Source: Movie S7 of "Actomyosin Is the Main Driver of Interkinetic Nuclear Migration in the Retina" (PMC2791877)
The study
The authors use live confocal imaging of zebrafish embryos to track nuclei of retinal neuroepithelial (progenitor) cells, which change position along the apicobasal axis between divisions. They test how the nuclei move and which parts of the cytoskeleton contribute, using morpholinos, a dominant-negative construct and drugs.

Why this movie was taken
It is the representative recording of embryos in which centrin2, a centrosomal protein that forms an interface between microtubules and the centrosome, is knocked down with a translation-blocking morpholino. Nuclei are labelled with H2B-RFP and shown in grey; two representative nuclei are pseudocoloured, one yellow and one red, so they can be followed. Single panel, from 32 h after fertilisation, one frame every 2 min for about 5 h; the printed clock runs from about 0:30 to 5:24 (h:min). No scale bar; apical and basal sides are not labelled in the frames.

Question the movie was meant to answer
How do nuclei in the retinal neuroepithelium move over time when centrin2 is knocked down?

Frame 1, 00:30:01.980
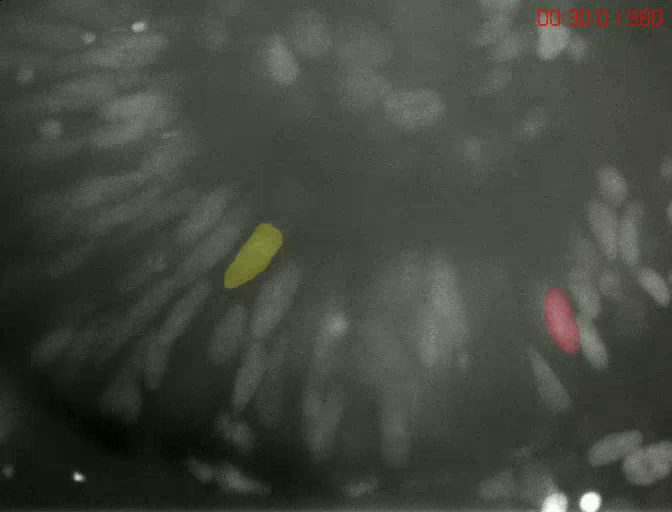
This is the retinal neuroepithelium of the optic cup, a pseudostratified sheet of progenitors each spanning from apical to basal surface. H2B-RFP marks chromatin, so the thin cell processes and centrosomes are unseen. The elongated nuclei fan around a central region that is probably the lens side, which would make the inner margin basal and the dark outer border apical, toward the pigmented epithelium.

In such epithelia, nuclei shift along the apicobasal axis during interphase and reach the apical surface for mitosis. Centrosomes sit at the apical end, so microtubules could connect them to the nucleus and guide it; actomyosin contraction and passive pushing by neighbours are alternatives. Knocking down centrin2 tests how much movement depends on the microtubule-centrosome interface.

At this point the epithelium keeps its radial architecture: nuclei lie at many depths, with long axes mostly along their cells, as expected for crowded interphase progenitors. Both tracked nuclei are smooth ovals near the inner margin on opposite flanks of the cup, probably basal and not in mitosis. No metaphase plate is clear; the compact bright bodies outside the outer border could be dying cells or condensed chromatin. A single frame cannot reveal whether any nucleus is moving.

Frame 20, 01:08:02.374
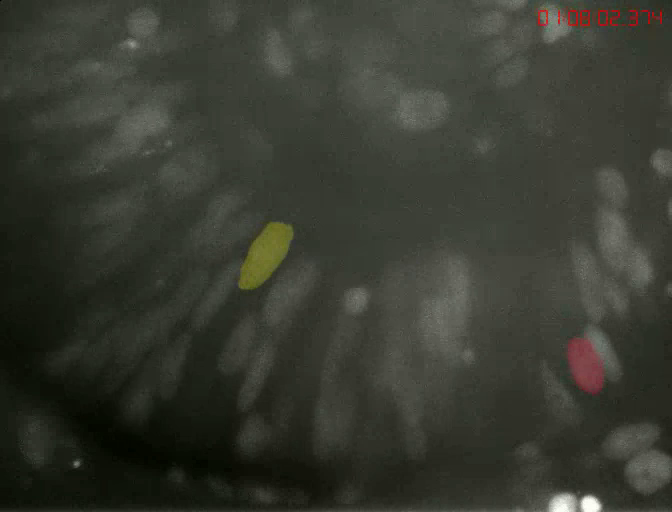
The nucleus tracked in red moves down its own cell toward the presumed apical surface, so the centrin2 morpholino has not frozen this nucleus. It starts basal to its immediate neighbour, draws level within about 12 min, stalls there for about 20 min, then slips past in the last 6-8 min. It travels about three-quarters of a nuclear length, over half a length relative to the neighbour, so local tissue drift explains only a little of it. The stop-and-go pattern would suit intermittent actomyosin contraction, or jostling by crowded nuclei, better than steady transport, though motor pulling on residual microtubule links remains possible.

The round nucleus between the flanks goes the other way, basally by about 1.3 of its diameters over the same period, while the nuclei apical to it stay nearly put. Nuclei in this sheet are therefore displaced in both directions at once.

The red-tracked nucleus also becomes shorter and rounder, which could reflect compression, rotation in the optical plane or an approach to mitosis; its chromatin shows no condensation yet. The yellow-tracked nucleus holds its basal position, so the two progenitors are not moving in step.

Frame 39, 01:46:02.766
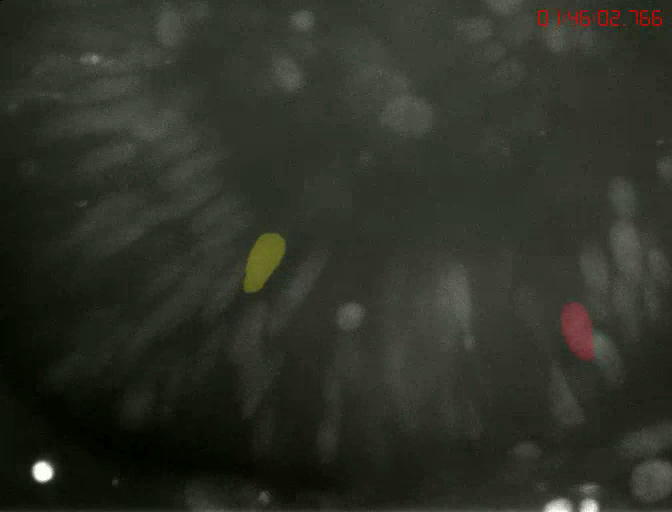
The progress of the red-tracked nucleus is undone: it slides back basally along its cell, so its earlier apical shift was an excursion rather than the start of a committed run to the apical surface. It draws level with its neighbour by about 1:20, pauses until about 1:30, then moves on until it lies over half a nuclear length basal to it. The neighbour stays nearly in place, so tissue drift does not explain the reversal.

The round nucleus between the flanks reverses too, in the opposite sense: it reaches its most basal point at about 1:12, then moves apically by about 1.4 of its diameters by 1:38, before turning basally again.

Back-and-forth movement at this slow pace fits fluctuating forces, probably transient actomyosin contractions or pushing by crowded nuclei, better than sustained one-way transport along microtubules. Without a control here, the role of centrin2 cannot be judged. The red-tracked nucleus stays oval without visible condensation, which weakens the idea that it was nearing mitosis. The yellow-tracked nucleus keeps its basal position.

A compact, bright body outside the retina moves into view between about 1:16 and 1:24 and remains round and undivided for 20 min, so it is probably pyknotic.

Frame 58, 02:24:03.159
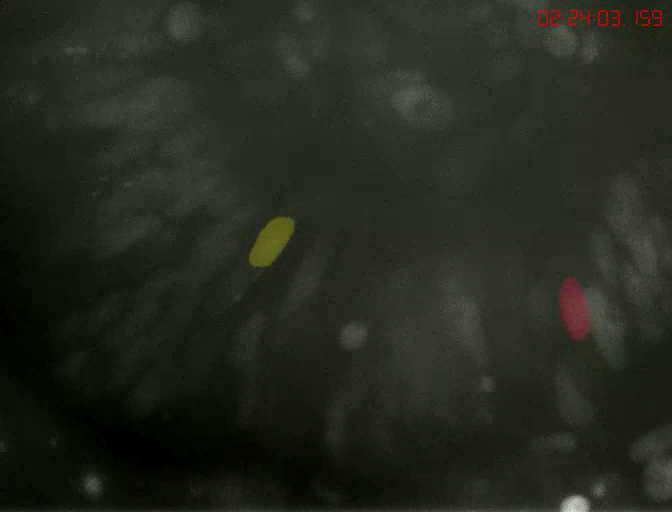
The red-tracked nucleus and the nucleus at its flank appear to swap places along the apicobasal axis, with no sustained run to the presumed apical surface by either tracked nucleus. The red-tracked nucleus creeps basally until about 1:54-1:58, then jumps apically by roughly a third of its length by 2:06. As it does so, the flanking nucleus slides or stretches basally behind it, its basal tip lying beyond the red-tracked one by about 2:10. Both then settle back side by side, and the red-tracked nucleus ends more basal than it began. Opposite steps of two touching nuclei suit an exchange of space in a crowded sheet; brief actomyosin pulses could look similar, and because the two overlap, part of the jump could be uncertainty about which outline belongs to which nucleus. The wedge-shaped nucleus apical to them keeps its place but bends into a hook at about 2:06-2:08, as if pressed or pulled locally.

The yellow-tracked nucleus drifts basally by about a third of its length while the nucleus beside it moves less. The round nucleus between the flanks first moves basally, then apically by about 1.2 diameters after 2:06, so there is no uniform shift of the sheet. The bright elongated nucleus between the flanks draws out an apical tail ending in a small bright body, which lies separate from it by 2:24.

Neither tracked nucleus condenses. The bright body outside the retina fades from about 2:06, through clearance of a dying cell or loss of focus.

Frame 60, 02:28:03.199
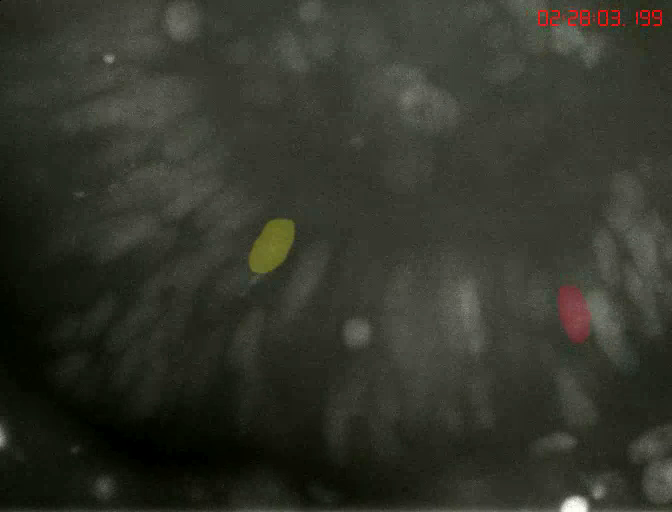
The two tracked progenitor nuclei essentially hold their places over these 4 minutes, with no run toward the presumed apical surface and no return from it. Each nucleus's centre shifts apically by only about a tenth of its length. The nucleus beside the red-tracked one moves slightly the same way, so this is hard to separate from tissue drift. The red-tracked nucleus stays at the more basal position it reached after its last excursion, so the forces on it are probably balanced or too weak to move it for now. A pause this short says nothing about which forces those are, or about centrin2's role.

The yellow-tracked nucleus looks broader, mainly by 2:26, without visible chromatin condensation. It may have turned or been squeezed by its neighbours, but many nuclei sharpen or brighten together, so a small focal shift could also expose a wider section of it. Entry into mitosis is not supported.

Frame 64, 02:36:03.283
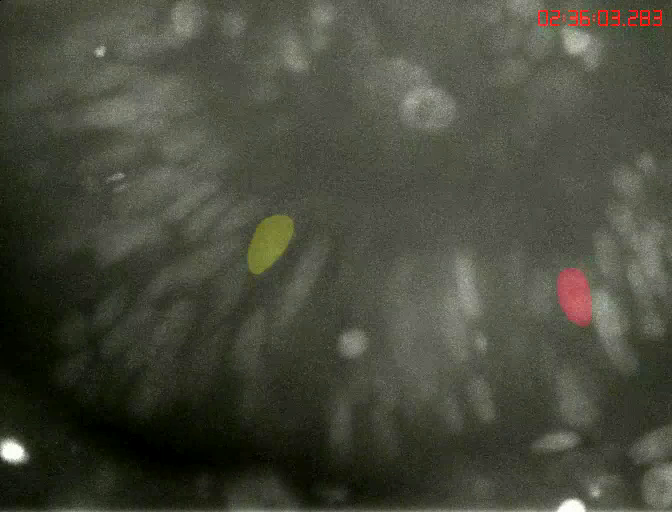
The red-tracked nucleus moves again, this time basally. It climbs about a quarter of its length toward the inner margin, mostly between 2:28 and 2:34, while the nucleus flanking its apical half hardly moves. The balance noted at 2:28 was only a brief pause. The shift is gradual rather than a jump, which would fit passive displacement by crowded neighbours or relaxation after contraction; weak microtubule-based pulling cannot be excluded.

Other progenitors move independently. The bright elongated nucleus midway between the tracked pair shifts basally, and the small bright body apical to it stays behind as a separate bead. The round nucleus beside it ends nearly half its diameter more apical, with a brief reversal on the way. The yellow-tracked nucleus stays put, so the opposing motions do not reflect drift of the whole sheet. If cells share a crowded space, basal steps in some may accompany apical steps in others, but no direct pushing is visible.

Brightness and focus change across the field, so sharper chromatin outlines are not evidence of condensation.

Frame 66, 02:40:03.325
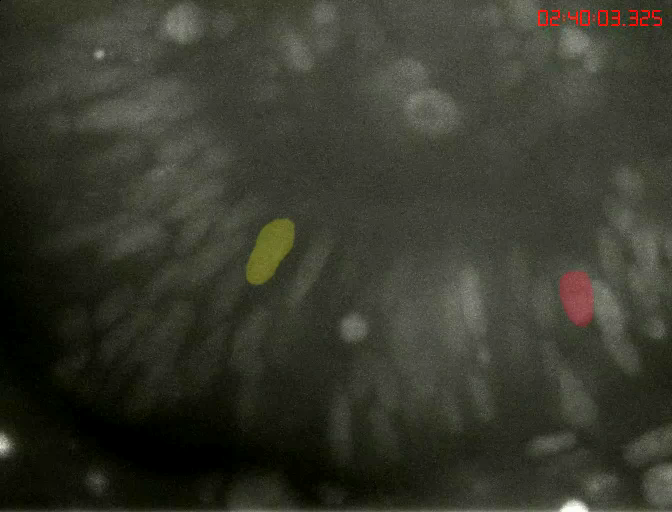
The untracked progenitors exchange directions while both tracked nuclei nearly hold their places. The round nucleus between the flanks moves basally by about two-thirds of its diameter, mostly in the first 2 minutes, more than undoing its recent apical gain. The bright elongated nucleus beside it, which had moved basally, now slips apically by roughly a quarter of its length. Such short reversals under centrin2 knockdown fit fluctuating local forces, and the opposite steps could be nuclei exchanging space in a crowded sheet. Brief actomyosin pulses in each cell remain possible, and neither mechanism is directly visible.

The red-tracked nucleus keeps its basal position beside its flanking neighbour, so its last basal step has at least paused. The yellow-tracked nucleus lengthens slightly and gains a shallow waist by 2:40, its apical end extending more than its basal end. It could be squeezed or turning within its narrow cell, but the pseudocolour outline is not exact enough to settle so small a change, and it is not evidence of division. Focus softens across the tissue, so the smallest shape changes are uncertain.

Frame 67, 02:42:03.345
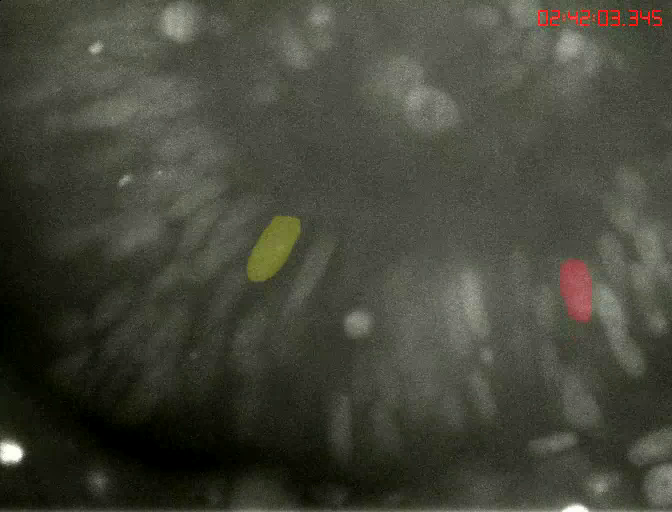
The red-tracked nucleus edges basally again, so the hold at 2:40 was another short pause. Its centre gains only about an eighth of its length, but its basal end advances more than its apical end, leaving it slightly longer and narrower. The progenitor nucleus flanking it does not follow and if anything shifts slightly apically, so tissue drift alone is an unlikely cause. A nucleus being squeezed along a narrow cell by crowded neighbours could stretch this way, as could weak pulling from the basal side; one 2-minute step cannot separate them.

The yellow-tracked nucleus loses the shallow waist seen at 2:40 and is again a plain oval. The waist was therefore a brief deformation or an outlining difference, not a lasting constriction. Its small displacement resembles that of the round nucleus between the flanks, so local drift probably explains both. Neither tracked nucleus shows condensed chromatin or a run toward the presumed apical surface.

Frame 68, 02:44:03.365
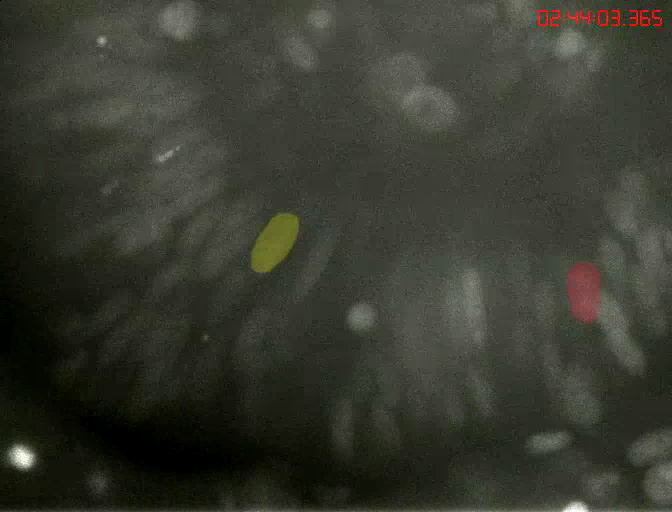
Neither tracked nucleus makes real progress along its own cell; most of what moves here is probably tissue shifting around them. The yellow-tracked nucleus edges basally by about a tenth of its length, but the slender nucleus beside it and the round nucleus between the flanks shift by a similar amount the same way, so this looks like local drift rather than force on one nucleus.

The red-tracked nucleus stops its basal creep and instead shifts sideways by about a quarter of its width, against the basal end of its flanking neighbour, which stays nearly in place. It also becomes slightly broader and shorter, undoing the stretch seen at 2:42. That stretch was therefore brief. Sideways displacement suits jostling or flexing of crowded cells better than a pull along the apicobasal axis, although a small focal change, which sharpens several nuclei, could contribute. Neither nucleus shows mitotic condensation.

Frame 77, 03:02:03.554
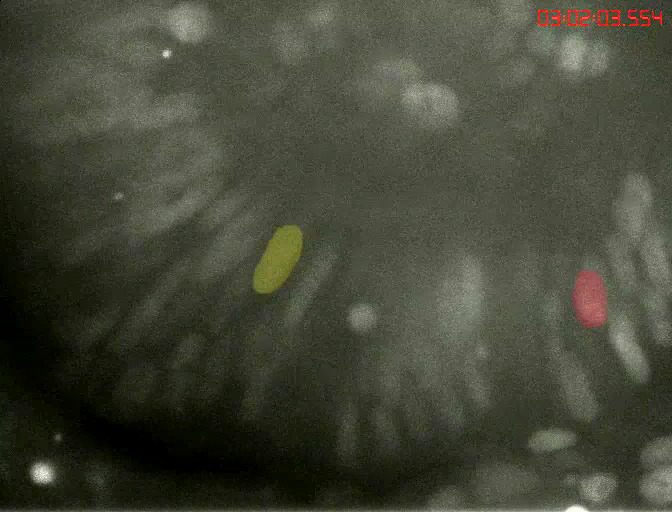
Progenitor nuclei on both flanks slip slightly toward the presumed apical surface, but in neighbouring groups, so this is probably local crowding or tissue shift rather than a run by one nucleus. The yellow-tracked nucleus moves apically by about a fifth of its length, roughly half of it in the first 2 minutes, and the slender nucleus beside it goes at least as far. The round nucleus between the flanks makes a small basal dip around 2:52 and returns, so the whole sheet is not sliding.

The red-tracked nucleus seems to stretch until 2:52 and then draw in its basal end by 2:54. A dim nucleus lies just basal to it from 2:54, where the longer outline had reached, so the outline probably took in part of that second nucleus, and an elastic recoil or a contraction cannot be claimed. Its apical end stays nearly in place. Its flanking neighbour shortens and moves farther apically, opening a gap, so relative to that cell it loses ground. Neither tracked nucleus condenses. Nuclei emerging near the apical border may reflect focus.

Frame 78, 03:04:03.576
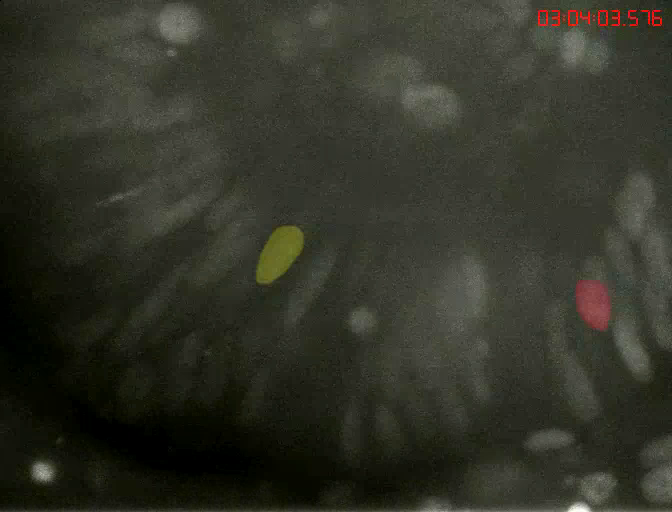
Neither tracked nucleus makes a run toward the presumed apical surface; both look shorter along their cells, but little of this can be called movement. The yellow-tracked nucleus keeps its basal end in place while its apical end draws back by about an eighth of its length. Its centre therefore shifts slightly basally, trimming a little of its recent apical gain.

The red-tracked nucleus looks squatter because the basal edge of its outline retreats, while its apical end hardly advances. The dim nucleus just basal to it is more exposed as a result, so the outline has probably dropped part of that second nucleus rather than followed a compression. The flanking progenitor nucleus does not advance with it.

The whole field dims and focus shifts, so part of the shortening may be a different optical section. Neither nucleus shows mitotic condensation.

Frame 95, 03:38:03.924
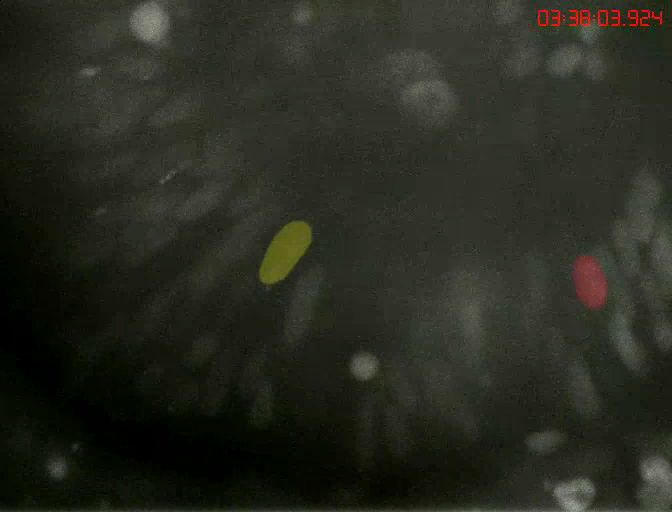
The round nucleus between the flanks now makes its largest apical movement so far: it holds until about 3:14, edges apically by 3:22, advances fastest to 3:26, then slows and stops after 3:32. It travels roughly two of its diameters while nearby nuclei shift much less, so drift is not enough to explain it. Earlier it swung back and forth over one to two diameters, with apical strokes from about 1:12 and 2:04 that were both undone; this stroke goes past its previous apical limit. Centrin2 knockdown has therefore not prevented a large apical displacement of this body. In the zebrafish retina, directed apical movement is described for nuclei in G2, before mitosis [PMC4309187]; this compact nucleus could be in G2, but it shows no metaphase plate, and a dying cell being displaced is also possible.

The red-tracked nucleus goes the other way, basally by about 40% of its length, mostly by 3:14; its flanking neighbour shares only the small last step. The dim nucleus that lay basal to it comes to lie along its flank, so the two probably slip past each other. The yellow-tracked nucleus dips apically around 3:16-3:18, then returns and lengthens.

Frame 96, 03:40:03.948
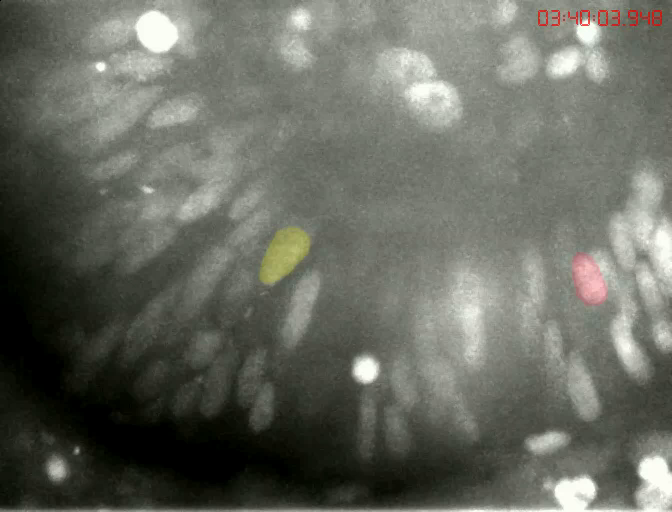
The progenitor nuclei nearly hold their places over these 2 minutes. H2B-RFP signal rises everywhere at once, in the retina and outside it, so this is a recovery in imaging rather than new histone or chromatin condensation. The nuclei that reappear along the apical side were probably there all along, and the epithelium still has its radial, multi-depth packing.

The round nucleus between the flanks stays where its apical run ended, gaining only about a tenth of its diameter, no more than local drift. It stopped short of the apical border, with slender nuclei still lying apical to it. It is far brighter than its interphase neighbours, smooth and without a metaphase plate, which fits compacted chromatin: a dying cell, or possibly early mitosis. That makes its run weaker evidence for normal pre-mitotic migration.

The yellow-tracked nucleus shortens slightly as its basal end draws in, perhaps through squeezing or a focal change. The red-tracked nucleus keeps its basal position.

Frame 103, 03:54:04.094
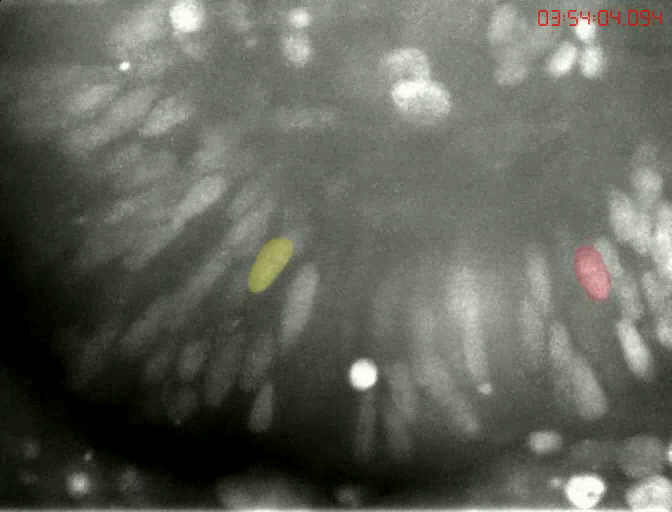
The nucleus tracked in yellow drifts toward the presumed apical surface by about a quarter of its length. It does so gradually, with pauses, while the slender progenitor nucleus beside it hardly moves, so this is more than local drift. With centrin2 knocked down, this nucleus can still be displaced, but the slow creep looks unlike a sustained run. Crowding or weak actomyosin contraction could drive it, as could residual microtubule pulling.

The red-tracked nucleus goes slightly the other way, basally by about a tenth of its length, mostly between 3:46 and 3:50; this is barely beyond the jitter of its neighbours.

The very bright round nucleus ends within a fraction of its diameter of where it began, smooth and undivided for another 14 minutes, which favours a dying cell over early mitosis. From 3:42 a small bright body is again clear at the apical tip of the bright elongated nucleus between it and the red-tracked one, where one was seen at 2:24-2:40. It wavers without net movement and is probably a chromatin fragment, apoptotic or a micronucleus.

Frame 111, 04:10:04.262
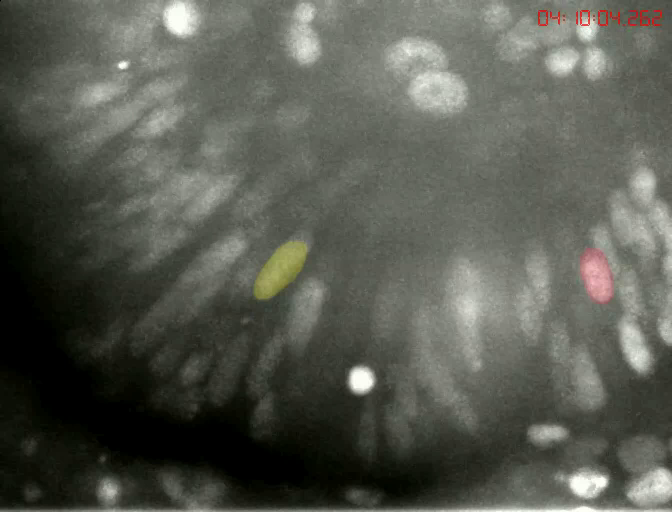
The red-tracked nucleus makes another small excursion along its cell, apically by about a fifth of its length by 4:02, then mostly back by 4:10. Its flanking progenitor nucleus hardly moves, so local drift is an unlikely cause. The bright round body between the flanks goes the other way over the same period, basally by almost half its diameter by about 4:00, then apically to just beyond where it began. These local, reversible steps fit fluctuating pushes or brief actomyosin pulses, though they could also be independent. The round body still does not divide, so a dying cell carried by its surroundings remains the likelier reading.

The yellow-tracked nucleus lengthens by about a fifth, with an uneven outline around 4:00, but makes no apical gain. The slender nucleus beside it slips slightly apically, so yellow's earlier creep has stalled. Squeezing within a narrow cell, or a focal change, could explain its stretch. The small bright body by the elongated nucleus shifts basally and fades, probably a fragment moving or leaving focus.

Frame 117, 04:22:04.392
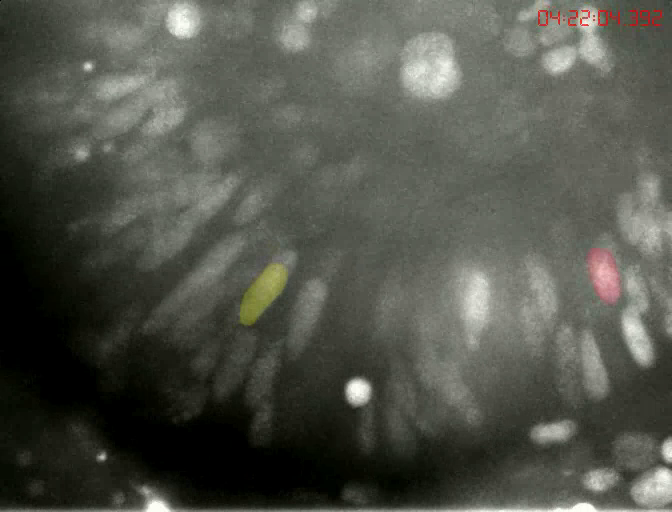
The yellow-tracked nucleus stays basal, and what looks like a large apical step is mostly a misplaced outline. Between 4:14 and 4:20 the outline slides apically by about 40% of a nuclear length, but a bright cap of the nucleus is left uncovered at its basal end, while the apical part of the outline lies over dark tissue. The apical end of the nucleus itself hardly moves; its basal end draws in, so its centre gains at most about a fifth of its length. The slender progenitor nucleus beside it barely moves. This is the same kind of small displacement as its earlier creep and does not show a run or a squeeze past neighbours. There is no visible mitotic condensation.

The red-tracked nucleus dips slightly apically around 4:14 and returns, ending with little net change. The bright round body drifts apically by nearly half its diameter, still undivided; as it is probably a dying cell, it may be carried or expelled by its neighbours. The bright elongated nucleus loses its thin apical tail after 4:18, through shape recoil or a focal change. Small bright specks appearing from 4:18 near the far flank are probably apoptotic debris.

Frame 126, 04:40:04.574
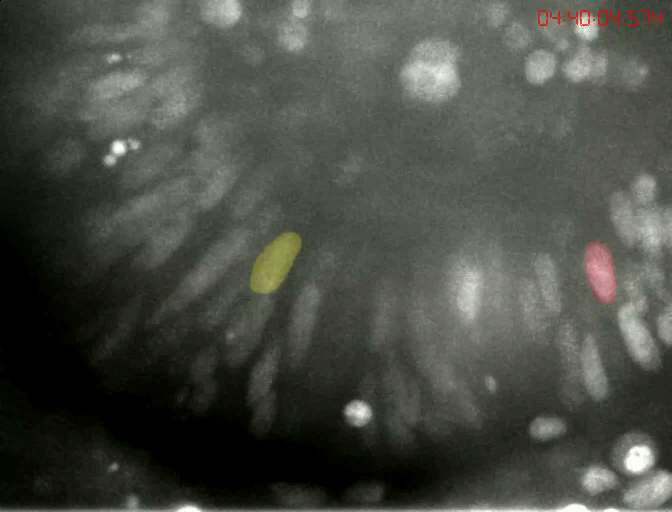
The two tracked nuclei make little real progress in either direction. The yellow outline returns basally by about half a nuclear length, mostly from 4:22 to 4:24, 4:28 to 4:34 and again after 4:38, but much of this is the outline coming back over the basal cap it had left uncovered. The nucleus itself lengthens again at its basal end, its apical end barely shifting, so its net basal change is about a fifth of its length at most; the slender progenitor nucleus beside it stays nearly put. The red outline also stretches basally until 4:28, taking in a dimmer nucleus there, and shortens by 4:30 without the bright nucleus moving. Neither event is evidence of elastic stretch and recoil.

The bright round body moves apically by more than three-quarters of its diameter, fastest at the end, and nears the apical border undivided. A small bright body lies apart from the bright elongated nucleus from 4:24, wavers toward and away from it, and is well apical to it by 4:40, probably a chromatin fragment. On the far flank, a compact body at 4:30 resolves into several beads, strengthening the apoptosis reading.

